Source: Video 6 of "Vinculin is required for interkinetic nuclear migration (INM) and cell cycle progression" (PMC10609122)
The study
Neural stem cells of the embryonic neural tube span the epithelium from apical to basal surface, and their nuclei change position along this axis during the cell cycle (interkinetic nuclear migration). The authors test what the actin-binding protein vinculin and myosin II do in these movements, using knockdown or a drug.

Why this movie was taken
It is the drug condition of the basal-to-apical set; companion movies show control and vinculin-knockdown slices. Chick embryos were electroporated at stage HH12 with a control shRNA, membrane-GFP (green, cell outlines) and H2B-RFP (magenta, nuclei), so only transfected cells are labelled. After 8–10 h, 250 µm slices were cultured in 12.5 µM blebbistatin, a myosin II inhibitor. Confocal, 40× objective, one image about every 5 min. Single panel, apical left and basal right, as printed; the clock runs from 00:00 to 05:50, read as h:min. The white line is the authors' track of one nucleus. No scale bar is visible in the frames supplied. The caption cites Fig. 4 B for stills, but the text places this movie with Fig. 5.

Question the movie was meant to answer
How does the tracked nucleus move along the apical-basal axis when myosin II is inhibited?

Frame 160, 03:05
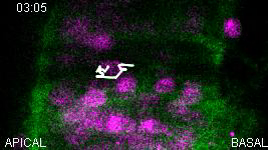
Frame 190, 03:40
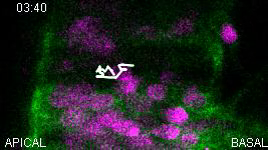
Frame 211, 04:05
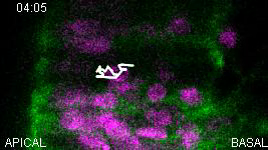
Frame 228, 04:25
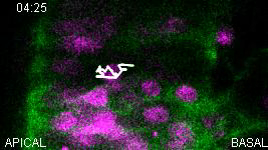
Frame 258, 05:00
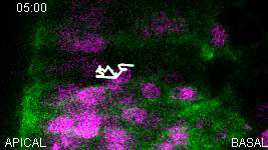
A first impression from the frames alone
Labelled membrane spreads past the basal margin, and a labelled nucleus later appears beyond it. Seen: early on, the basal membrane-GFP margin beside the cluster is a fairly straight edge. From about 02:45–03:05, GFP extends beyond it as a growing fan with thin, branching strands, clear at 03:30, 03:55, 04:25 and 05:05. A bright H2B nucleus lies outside the wall at about 05:00–05:25, near the end of this fan. The upper part of the margin shows much less of this. The notes do not describe it. Inference: basal endfeet may be losing their confinement and sending out protrusions when myosin II is inhibited, or labelled cells (neurons, neural crest or delaminating progenitors) may be leaving through the basal side. Known from other cell types: blebbistatin often promotes long, branched protrusions. A slice that flattens or tilts could also bring existing outside cells into focus.

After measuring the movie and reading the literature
Labelled cells outside the wall come into view
Green membrane signal does build up outside the basal wall of this one drug-treated neural tube slice, but it first shows up detached near the frame edge, the late nucleus comes in from that edge instead of being seen to leave the wall, and labelled cells or strands also lie outside the wall in four slices without the drug.

What would settle this could not be tested: the files hold no z-stacks, basal lamina stain, cell markers, washout or pre-drug images, and my automatic drug-control comparison failed. Cause and cell identity are therefore open.

The wall of the neural tube should end at its basal margin. In this one slice under a myosin II inhibitor, the first reader saw green membrane signal spread past that margin and a labelled nucleus later beyond it.

The signal is real. Measured from the wall, green 16-26 px beyond the lower margin rises from about 3 in the first 100 min to about 43 by five hours; inside the wall it rises from 44 to 75. Strands show once contrast is raised.

The outward story is weaker. The signal starts near 01:35 as a patch close to the right edge of the frame, parted from the wall by a dark gap that fills later. The late nucleus comes in at the right edge and ends nearer the wall, 46 px away after readings of 53-59 px. Of three H2B objects near that edge, two move inward, one shows no clear motion, and none is seen leaving the wall. Another labelled nucleus is outside from the first frame.

In the other movies, 5 of 5 show some labelled cell, nucleus or strand outside the wall, four of them without drug. The fan itself is clear in 0 of 5.

The best reading, about 60%, is that cells and processes already outside, perhaps neural crest or neurites, come into the field or plane. Several results go against it. The wall was nearly still at 100-250 min, when most of the rise happened, so in-plane drift cannot explain it alone. Box motion outside was near zero at 165-275 min. From 160 to 215 min the signal grows continuously from the wall. Faint H2B spots near the wall edge were not tracked. Depth change or cell migration would fit, but neither was measured. Real local spreading remains possible; nothing ties it to the drug.

The paper prints the haze in Fig. 5B without comment; Figs 4 and 5 were viewed, Figs 6 and 7 were not. The nearest opened work shows that lowering Rho or ROCK activity speeds crest emigration in chick, with long protrusions. At most, endfoot spreading under blebbistatin would be new, and it is not shown. I score it low.

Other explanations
1. Basal endfeet or cells protrude or breach because myosin II is inhibited: about 12%. For: drug present, signal becomes continuous with the lower wall while the wall is still; the exact fan is not seen in 4 DMSO movies. Against: 0 cells tracked across the wall, patch starts detached, 4 of 4 DMSO movies have some outside cells or strands, and the other drug movie does not show the same fan.
2. Normal crest or neuron emigration, or axon outgrowth, through this wall during the movie, independent of drug: about 20%. For: outside cells in DMSO slices; crest leaves the trunk tube at about these stages (established knowledge). Against: no crossing captured; dorsoventral level not stated; no marker.
3. Gain, rising GFP or blur only: about 8%. For: inside green rises about 1.7-fold, total image green about 27 to 34. Against: outside signal rises more than tenfold, has strands, and is uneven along the wall.
Rivals overlap: outside crest cells may have left the tube hours earlier.

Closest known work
Nearest opened: PMC2577655, chick: Rho loss, or the ROCK inhibitor Y27632 in explants, speeds and increases neural crest emigration (3.2-fold more cells on the substrate at 16 h) with long protrusions. Same: chick neural tube, lowered Rho/ROCK signalling (upstream of myosin II), protrusive cells outside. Differs: not blebbistatin, crest marked by HNK-1, not slices or endfeet. Left as new: at most endfoot spreading under blebbistatin, which is not shown here.
PMC10609122 (source, opened): same movie; fan visible in Fig. 5B, not described.
PMC5662599 (opened): live imaging of chick trunk crest leaving electroporated explants with polarised protrusions, including controls. Differs: no blebbistatin result in the passages returned.
PMC2131750 (abstract only; opening refused by the call limit): motor neuron cell bodies leave the cord when boundary cap cells are removed.
No search result described blebbistatin-induced basal spreading in neural tube; titles and abstracts of open papers only.

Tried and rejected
Repeated frames: timing uses the 71 distinct images. Pure brightness rise: not enough. In-plane drift as sole cause: rejected, because the wall is nearly still at 100-250 min. Box cross-correlation outside: -27 px (0-100 min), -11 (100-165), -2 (165-210), +1 (210-275), -11 (275-310), -4 (310-350); the box includes the wall, and the tissue box read near zero because the fixed overlay lies in it, so neither is proof of inflow. Automatic wall finding in the other movies was unstable (wall jumps by tens of pixels, misses visible outside cells in V5 and V4), so a check is not used and drug against control is judged by eye. Reading PMC2131750 was refused: no calls left.

